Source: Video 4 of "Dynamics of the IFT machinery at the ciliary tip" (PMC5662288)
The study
The authors follow single intraflagellar transport (IFT) trains and their motors in flagella of the green alga Chlamydomonas reinhardtii, to learn how they behave at the flagellar tip. Normally many trains crowd there and cannot be told apart.

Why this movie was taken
It is one of a set in which one, two or three fluorescent trains are let in; here, three. The strain is pf18 IFT27-GFP: paralysed flagella stuck to glass, with GFP (white) on an IFT complex B protein. In PhotoGate, a focused laser first bleaches the distal flagellum, pauses near the base to admit trains, then pulses to bleach later arrivals. Single-panel TIR fluorescence, recorded at 10 frames per second and played in real time; gate-on frames were removed, so time is not continuous. Red borders mark pre-bleaching frames; a red line, the gate. Authors' arrows: cyan, base-to-tip particles; magenta, tip-to-base particles. Scale bar 3 µm. The field appears shifted between first and last frames.

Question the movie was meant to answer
What happens to the fluorescent signal of three admitted trains after they enter the flagellum?

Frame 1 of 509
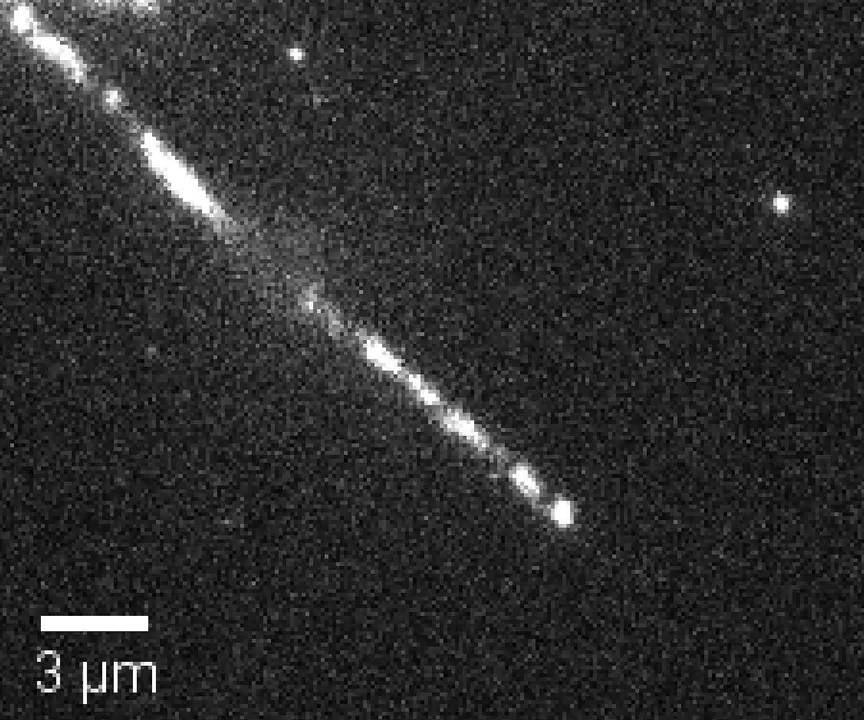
The flagellum is a microtubule axoneme sheathed in membrane, with no ribosomes of its own, so IFT has to deliver its building material. From other work, kinesin-2 hauls trains of IFT-A and IFT-B complexes from base to tip, carrying dynein-1b as inactive cargo. At the tip the trains are remodelled and dynein brings material back. IFT27-GFP marks IFT-B, so it reports the trains rather than the motors. The pf18 mutation paralyses beating but leaves IFT running, and the flagellum lies flat on the glass within the evanescent field.

The flagellum is still fully loaded and unbleached: IFT-B forms a chain of elongated and compact clusters along the shaft, ending in a bright spot at the distal tip. A second row of clusters continues on the far side of a dim, hazy gap. The whole line is about 20 µm, too long for one flagellum, so these are probably the cell's two flagella pointing opposite ways, with the bases and out-of-focus cell body at the gap. One frame cannot give direction, and the tip spot could hold several trains at once. PhotoGate should clear this background and admit three trains, testing whether each returns intact or its IFT-B is split and mixed among departing trains.

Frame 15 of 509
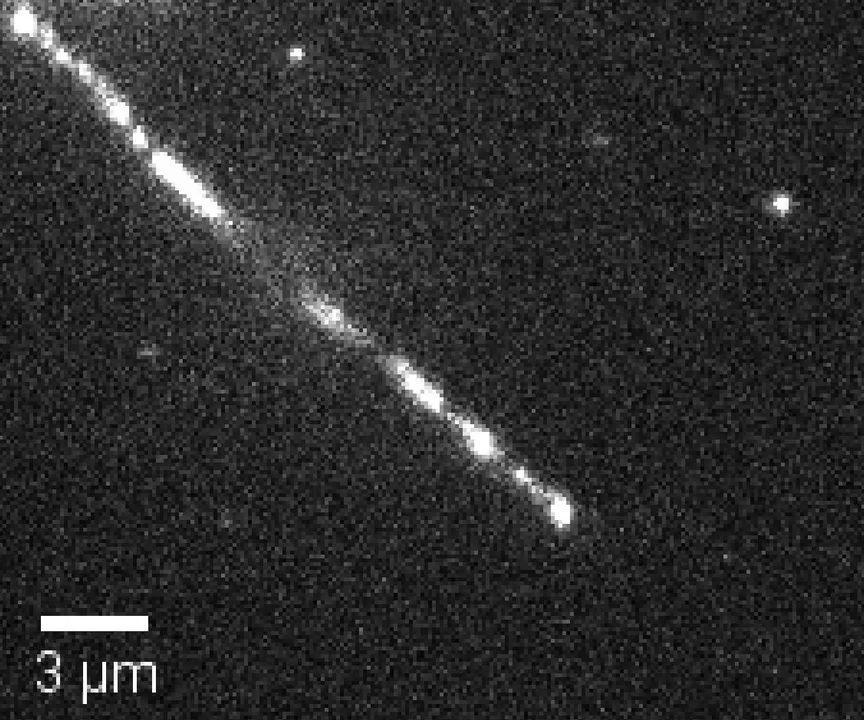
IFT-B is in steady, unbroken traffic along the flagellum, still before any visible bleaching. Over about half a second the clusters along the shaft rearrange, their gaps opening and closing while the axoneme stays put. (Each recorded image fills three successive frames, so 30 frames make one second.) This fits motor-driven trains: anterograde trains move at about 2 µm/s in other Chlamydomonas work (PMC7652414), enough for roughly 1 µm here. Trains going both ways overlap so heavily that I cannot follow one with confidence, or say which clusters kinesin-2 or dynein-1b is pulling.

The tip spot stays bright in place while the shaft pattern changes, so IFT-B is probably held there as arrivals replace departures. Another spot persists at the far end of the opposite row, supporting two flagella, each with a tip pool. The long bright patch in that second row, near the gap, also barely moves; it may be stalled or accumulated IFT-B, possibly a basal pool. Dim IFT-B on the near side of the gap could be trains rising from the base into the evanescent field.

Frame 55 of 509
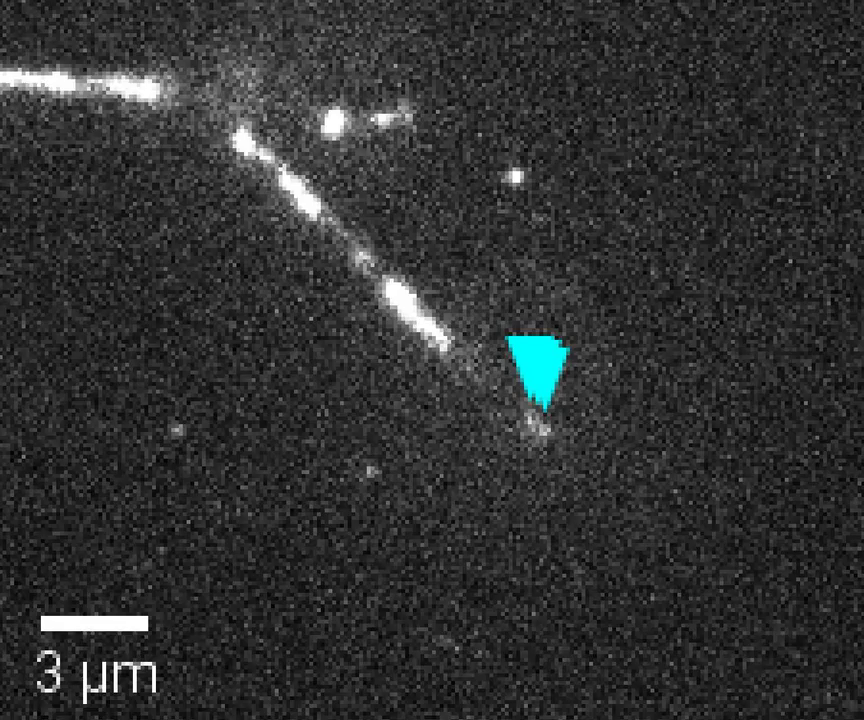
The target flagellum's resident IFT-B has gone dark, and a small group of fresh IFT-B particles is now entering near its base. The shaft and tip pool that glowed before are missing beyond a faint, slightly elongated IFT27-GFP patch, which the authors mark as moving tipward with several overlapping arrows, so it probably holds more than one train. The laser probably destroyed the fluorophores without removing the proteins, so unlabelled-looking trains and tip material should still be there, invisible.

Allowing for the field shift, the bright row still present is the opposite flagellum. It keeps its tip spot and its long patch beside the basal gap, so bleaching was local, and that patch looks even more like held or accumulated IFT-B.

The admitted group appears where dim IFT-B lay earlier, supporting the idea of trains rising from the base into the evanescent field; that would help explain its weak signal. Kinesin-2 is presumably carrying it, with roughly 9 µm left to the former tip spot. One frame cannot show its speed.

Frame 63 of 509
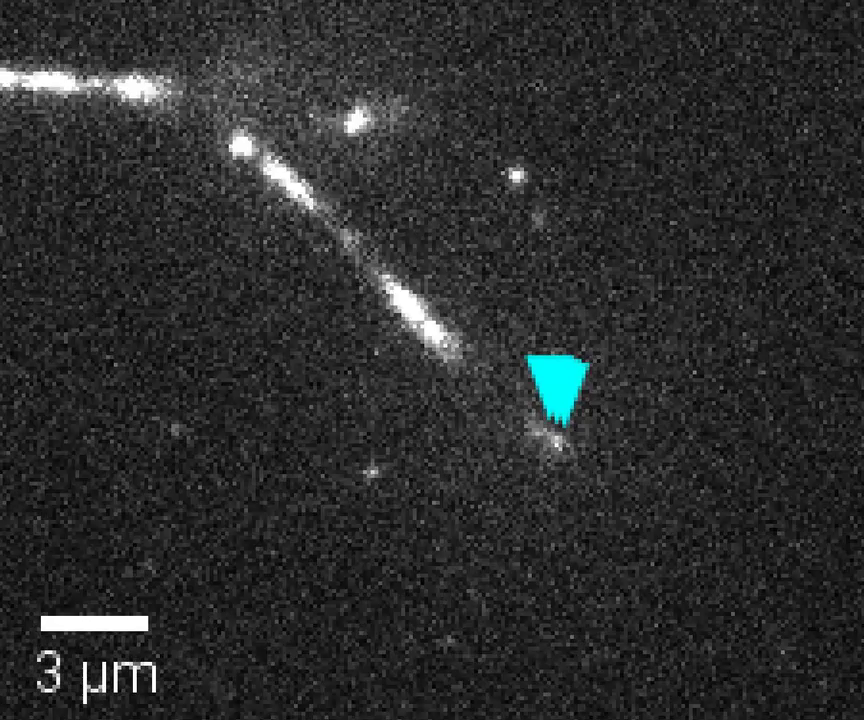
The admitted group keeps moving tipward, away from the basal gap and into the bleached part of the flagellum. Its faint IFT27-GFP patch advances about 0.5–0.7 µm in 0.3 s, with no visible reversal, which fits processive hauling by kinesin-2.

That is about 2 µm/s, close to the usual speed of Chlamydomonas anterograde trains (about 2.1 µm/s in PMC7652414), so neither bleaching nor the paralysed axoneme seems to have slowed the motor much. The estimate is rough, because the patch is blurry and the interval short. The patch is longer than a single compact spot and carries overlapping arrows, so it probably contains trains travelling close together; a weak smear behind it may be a trailing train or IFT-B left near the base.

The distal flagellum shows no clear labelled IFT-B ahead of it. In the opposite flagellum a bright cluster moves out along the shaft toward that flagellum's tip, while the tip spot and the long basal patch both persist, so its IFT appears unaffected by the bleaching.

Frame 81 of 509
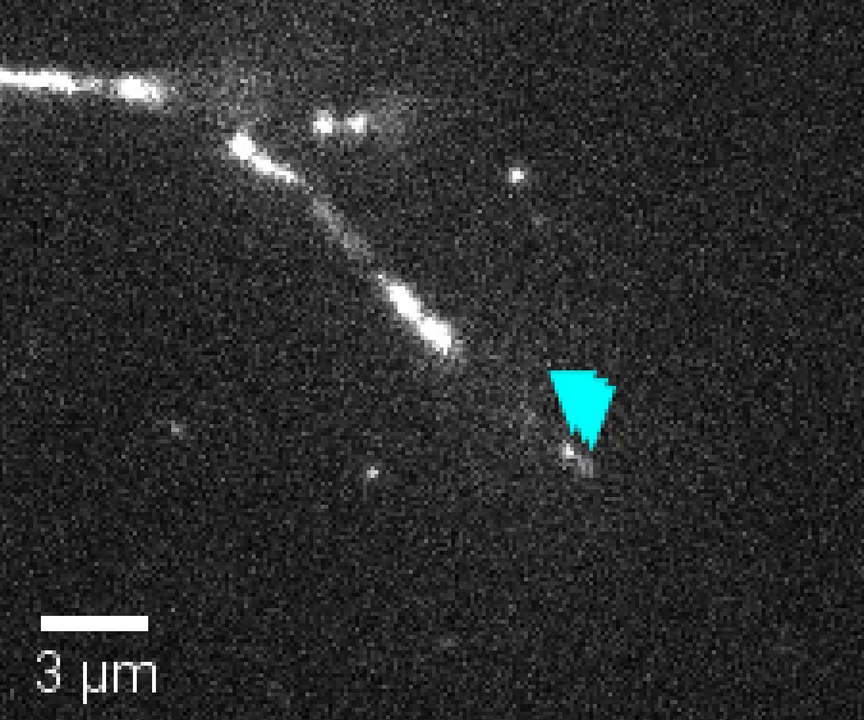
The admitted IFT-B is now visibly a close convoy of at least two trains. The faint IFT27-GFP patch resolves into two spots about 0.6 µm apart, and the authors' overlapping base-to-tip arrows suggest that all three admitted trains may be here, though I cannot separate a third.

Both spots move tipward together, keeping their spacing, with no visible reversal or fusion. This fits separate trains each pulled by its own kinesin-2 motors along the axoneme. The leader covers about 1 µm in 0.6 s, or 1.6 µm/s, a little below the usual anterograde speed but in its normal range, so ordinary kinesin-2 transport is enough to explain it.

The flagellum ahead remains dark, so no labelled IFT-B has visibly reached the tip. In the opposite flagellum the bright tipward train keeps moving outward at about 2 µm/s and nears the tip pool, and the persistent patch near the base shows two cores, so it probably holds more than one accumulation of IFT-B.

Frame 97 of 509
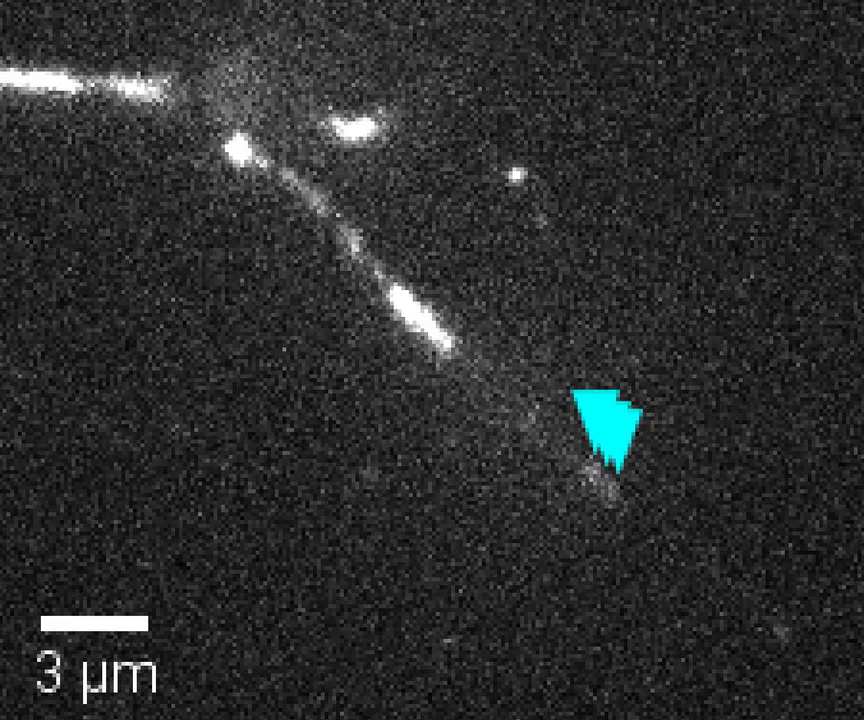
The admitted convoy keeps moving tipward, and nothing yet suggests that its trains split, fuse or turn back. Its two IFT27-GFP spots advance together by about 1 µm in 0.5 s, close to 2 µm/s, with their spacing roughly kept. Kinesin-2 is therefore probably still hauling intact trains; a third remains unresolved. The spots flicker but do not brighten as they move outward, so the flagellum is probably lying fairly flat in the evanescent field here, although photobleaching could offset brightening.

A hazy patch nearer the base stays put while the convoy leaves it, so it is probably not a following train. About 6 µm ahead, a very faint spot comes and goes near the former tip, perhaps incompletely bleached IFT-B or material on the glass; the convoy has not reached it.

In the opposite flagellum the bright outward-moving train runs into the tip pool and merges with it, so the elongated tip signal becomes a compact spot as kinesin-2 delivers its load. Small clusters then lie on the basal side of that spot, which could be IFT-B leaving the pool.

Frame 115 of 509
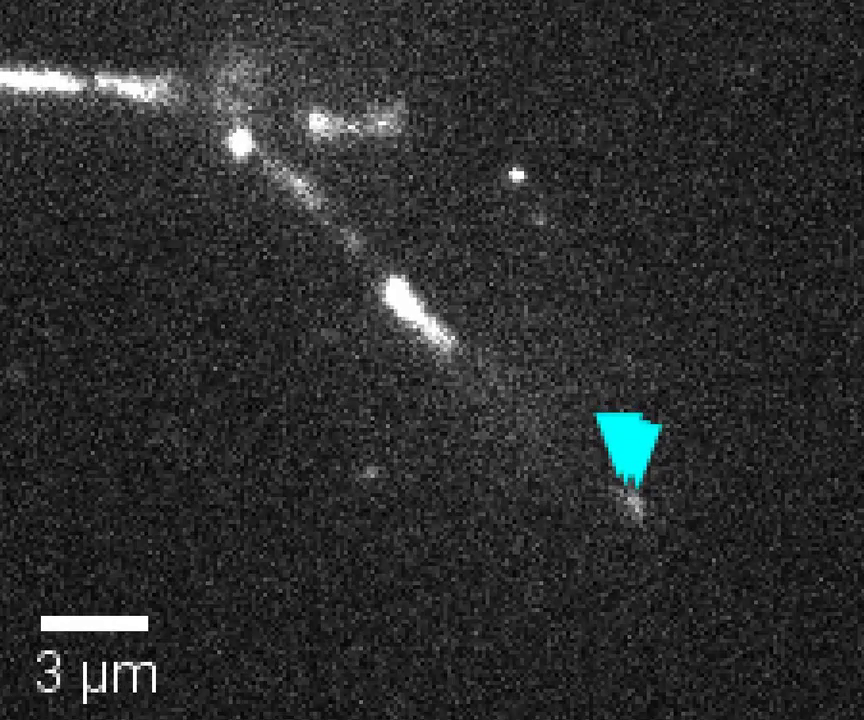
The admitted trains are still being carried tipward, but they are now bunching: the rear IFT27-GFP spot lags at first, then closes on the leader, until they form one short streak. The leader covers about 0.8 µm in 0.6 s, roughly 1.3 µm/s. Separate kinesin-2 teams stepping at slightly different speeds could let one train catch another. Fusion cannot be claimed, because trains this close blur together, and the third is still unresolved.

In the opposite flagellum, dim IFT-B clusters travel from the tip side toward the basal patch at about 2.5 µm/s, and the first merges into it. This is probably dynein-1b-driven return traffic: it is faster than the tipward trains, as expected if a different motor drives it, and not far below the roughly 3.6 µm/s measured for retrograde IFT elsewhere (PMC7652414). Normal speeds in both directions say the cell's transport is healthy.

The faint spot near the former tip is no longer evident, so it was probably not stable residual IFT-B.

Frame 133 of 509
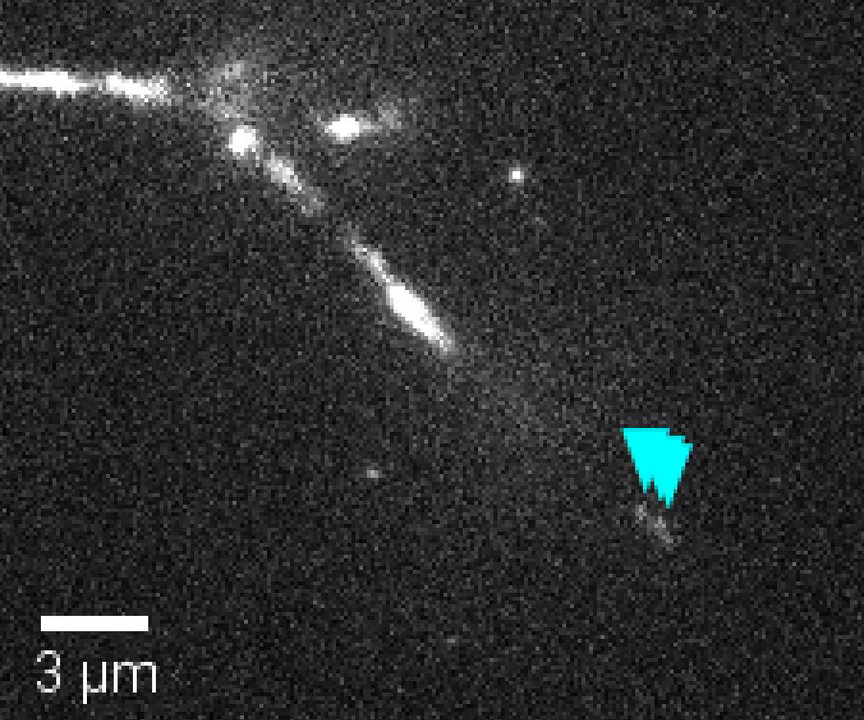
The admitted trains open up again while kinesin-2 presumably keeps hauling them tipward, so the bunching was a close approach and not a fusion. The short IFT27-GFP streak stretches and soon resolves into two spots about 0.6 µm apart, similar to their original spacing. The leader gains about 0.9 µm in 0.6 s, near 1.6 µm/s, and neither spot turns back. Slight speed differences or brief pauses between separate motor teams would explain trains that close up and then part. This supports independent particles on the same axoneme, although the third train remains unresolved.

The trains have not visibly reached the former tip, still about 4.5 µm away, so remodelling there is untested.

In the opposite flagellum two things happen at the tip-facing edge of the basal patch. First a small dim cluster arrives from the tip side and merges with the patch, probably returning IFT-B. Then a brighter cluster bulges out of the same edge and begins to draw away tipward, probably an anterograde train setting off, so the patch is a place that IFT-B both enters and leaves.

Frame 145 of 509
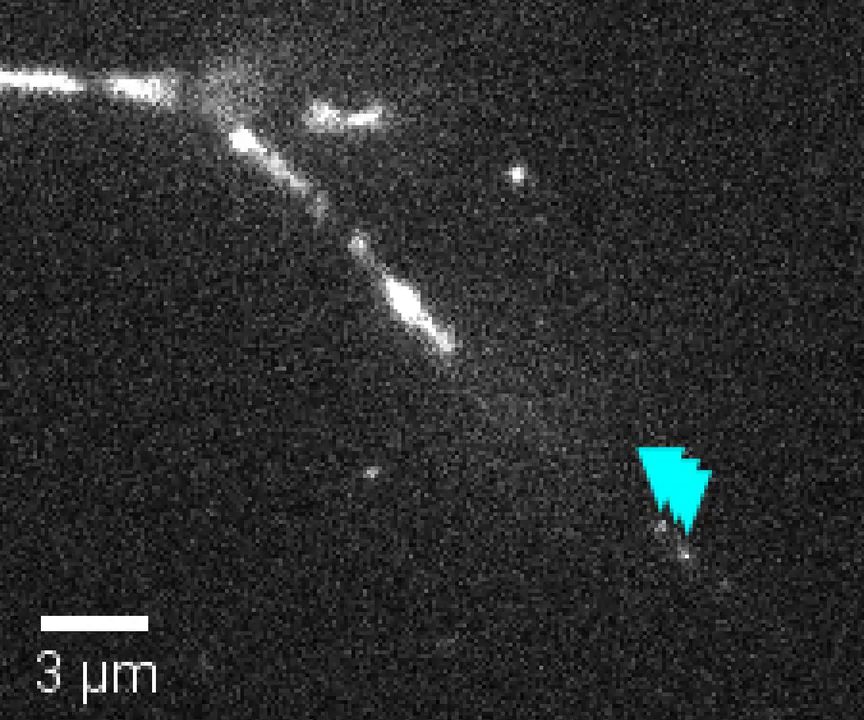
Kinesin-2 is presumably still hauling the admitted trains tipward as separate units. The two visible IFT27-GFP spots advance by roughly 0.7–1 µm in 0.4 s, near 2 µm/s. They blur in between but end up sharper and roughly 1 µm apart, with no clear reversal or fusion, so the group is stretching slightly. The authors' three arrows now fan out a little, but I still cannot resolve a third spot. Distal to the pair, a very faint speck shows for only about 0.2 s and shifts slightly basally; it is too near the noise to call IFT-B, and the trains have not reached it.

In the opposite flagellum, the cluster that had bulged from the basal patch separates cleanly and moves about 0.4 µm farther tipward, which is what an anterograde train leaving the patch should do. It starts at about 1 µm/s, slower than the trains in mid-shaft. Farther out, IFT-B clusters close the gap below the tip spot, possibly arrivals joining the tip pool.

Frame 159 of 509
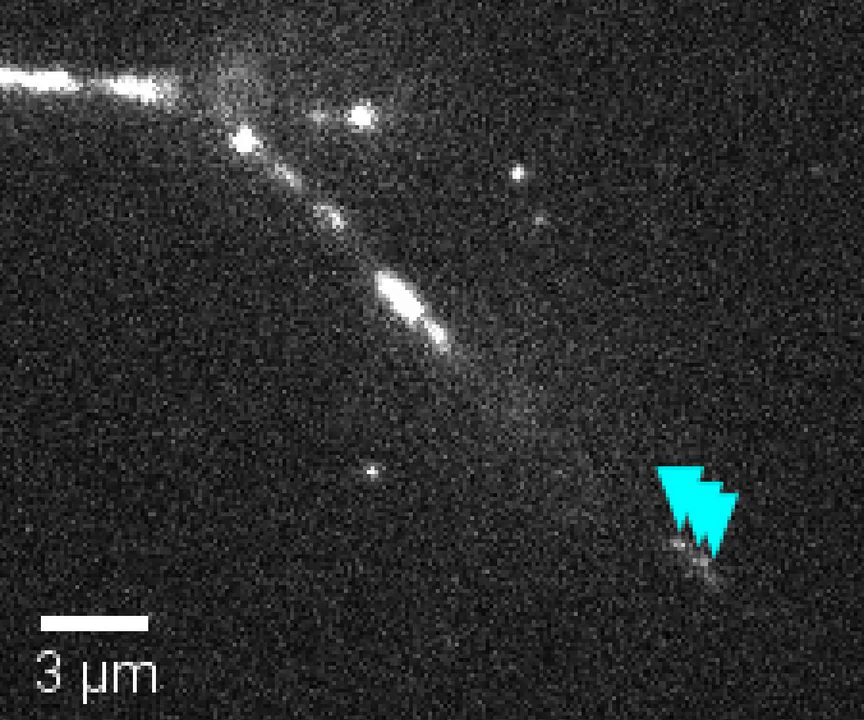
Kinesin-2 is presumably still carrying the admitted trains tipward, and the group now shows the first hint of all three. The paired IFT27-GFP spots blur into a streak about 1 µm long, which ends with three weak maxima roughly 0.6–0.8 µm apart, one beneath each of the authors' arrows. The distal maximum is faint, so I would not yet call it a certain third train. The rear train gains about 0.7 µm in 0.5 s, or 1.5 µm/s. Nothing clearly turns back, and the convoy stretches rather than fusing, which fits separate motor teams. The former tip is probably still 2–3 µm away, so these trains remain in transit.

In the opposite flagellum, the IFT-B cluster that left the basal patch continues tipward for about 1 µm, supporting the view that it is an anterograde train. At about 2 µm/s it has picked up speed since leaving and now moves much like the admitted trains, so kinesin-2 transport looks alike in both flagella.

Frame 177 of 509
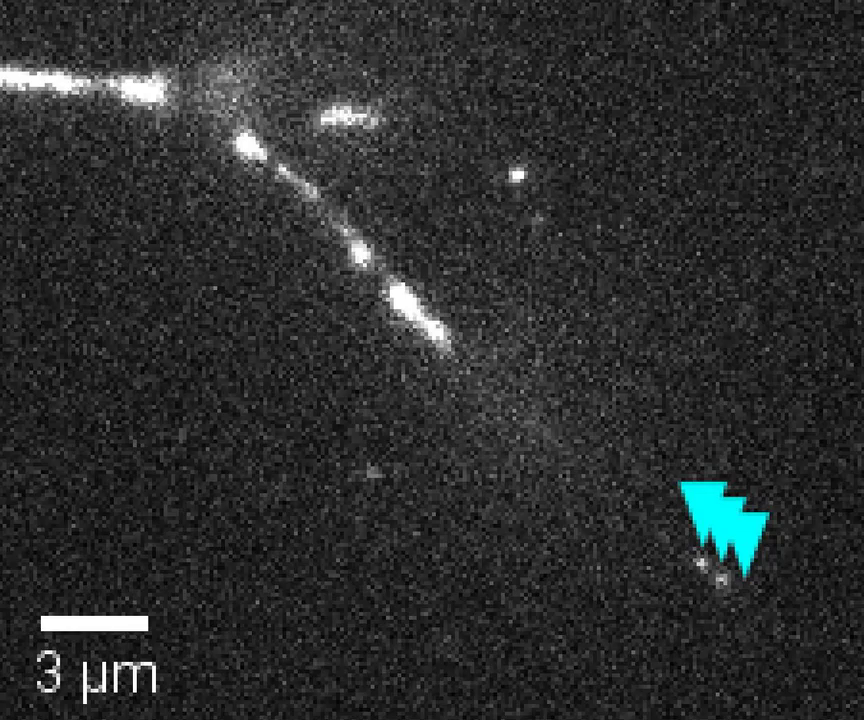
Kinesin-2 is presumably still carrying the admitted trains tipward, and the case for three separate IFT-B particles is stronger. Early in the interval the convoy again shows a rear spot and a longer streak ahead with a distinct leading end, at times as bright as the rear train. That makes the distal maximum unlikely to be only a noise speck. The leading end then fades, leaving two sharp IFT27-GFP spots about 0.7 µm apart and only the authors' third arrow ahead of them. Photobleaching or a small rise off the glass could dim the leading train; I see no evidence that it has unloaded or turned back. The rear train gains about 0.8 µm in 0.6 s, near 1.5 µm/s, with the former tip probably 1–2 µm ahead of the leader.

In the opposite flagellum, another IFT-B cluster, brighter than the last, detaches from the basal patch and moves tipward at about 1.7 µm/s, so the patch seems to launch successive anterograde trains.

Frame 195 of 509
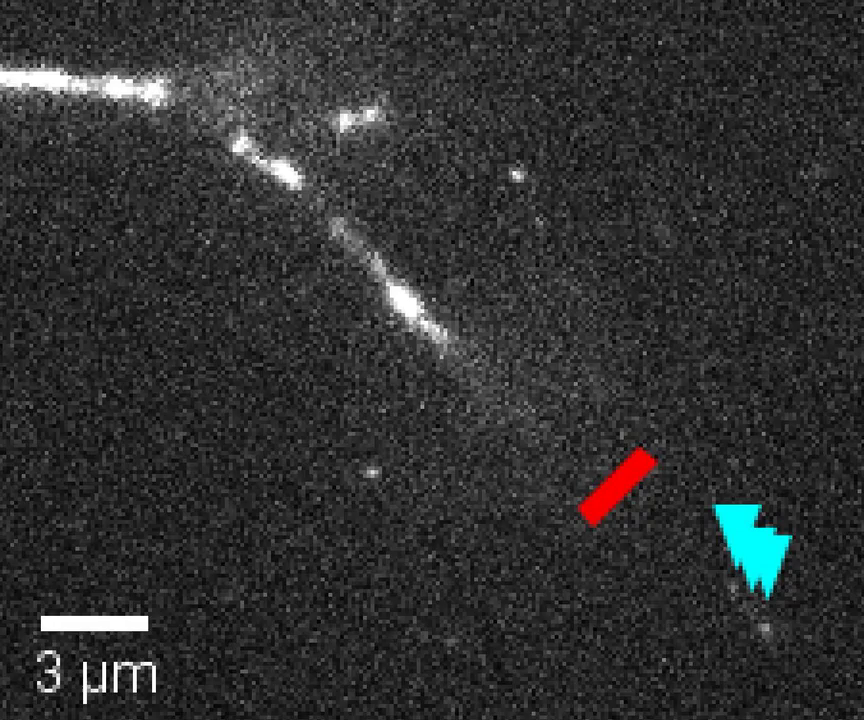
All three admitted trains are now plain: three evenly spaced IFT27-GFP spots, roughly 0.8 µm apart, run in file for part of this interval, so three IFT-B particles are sharing the axoneme, each probably with its own kinesin-2 motors. The leader, which had faded, reappears, so it had not unloaded. The rear train advances about 1.1 µm in 0.6 s, near 1.9 µm/s, with no reversal, and the leader is probably within 1 µm of the former tip. By the end only the front spot and a faint rear one are clear; with the middle train's place dark, dimming or flicker is likelier than fusion.

The gate fires its first pulse, hiding the picture for 0.2 s, and its mark is now drawn about 4 µm behind the rear train. Such pulses should bleach later arrivals, so any new signal near the tip should come from these three. The trains reappear about where their earlier speed would put them, so little time is hidden.

In the opposite flagellum, the detached IFT-B cluster moves another 1 µm tipward while stretching and dimming, confirming anterograde traffic there.

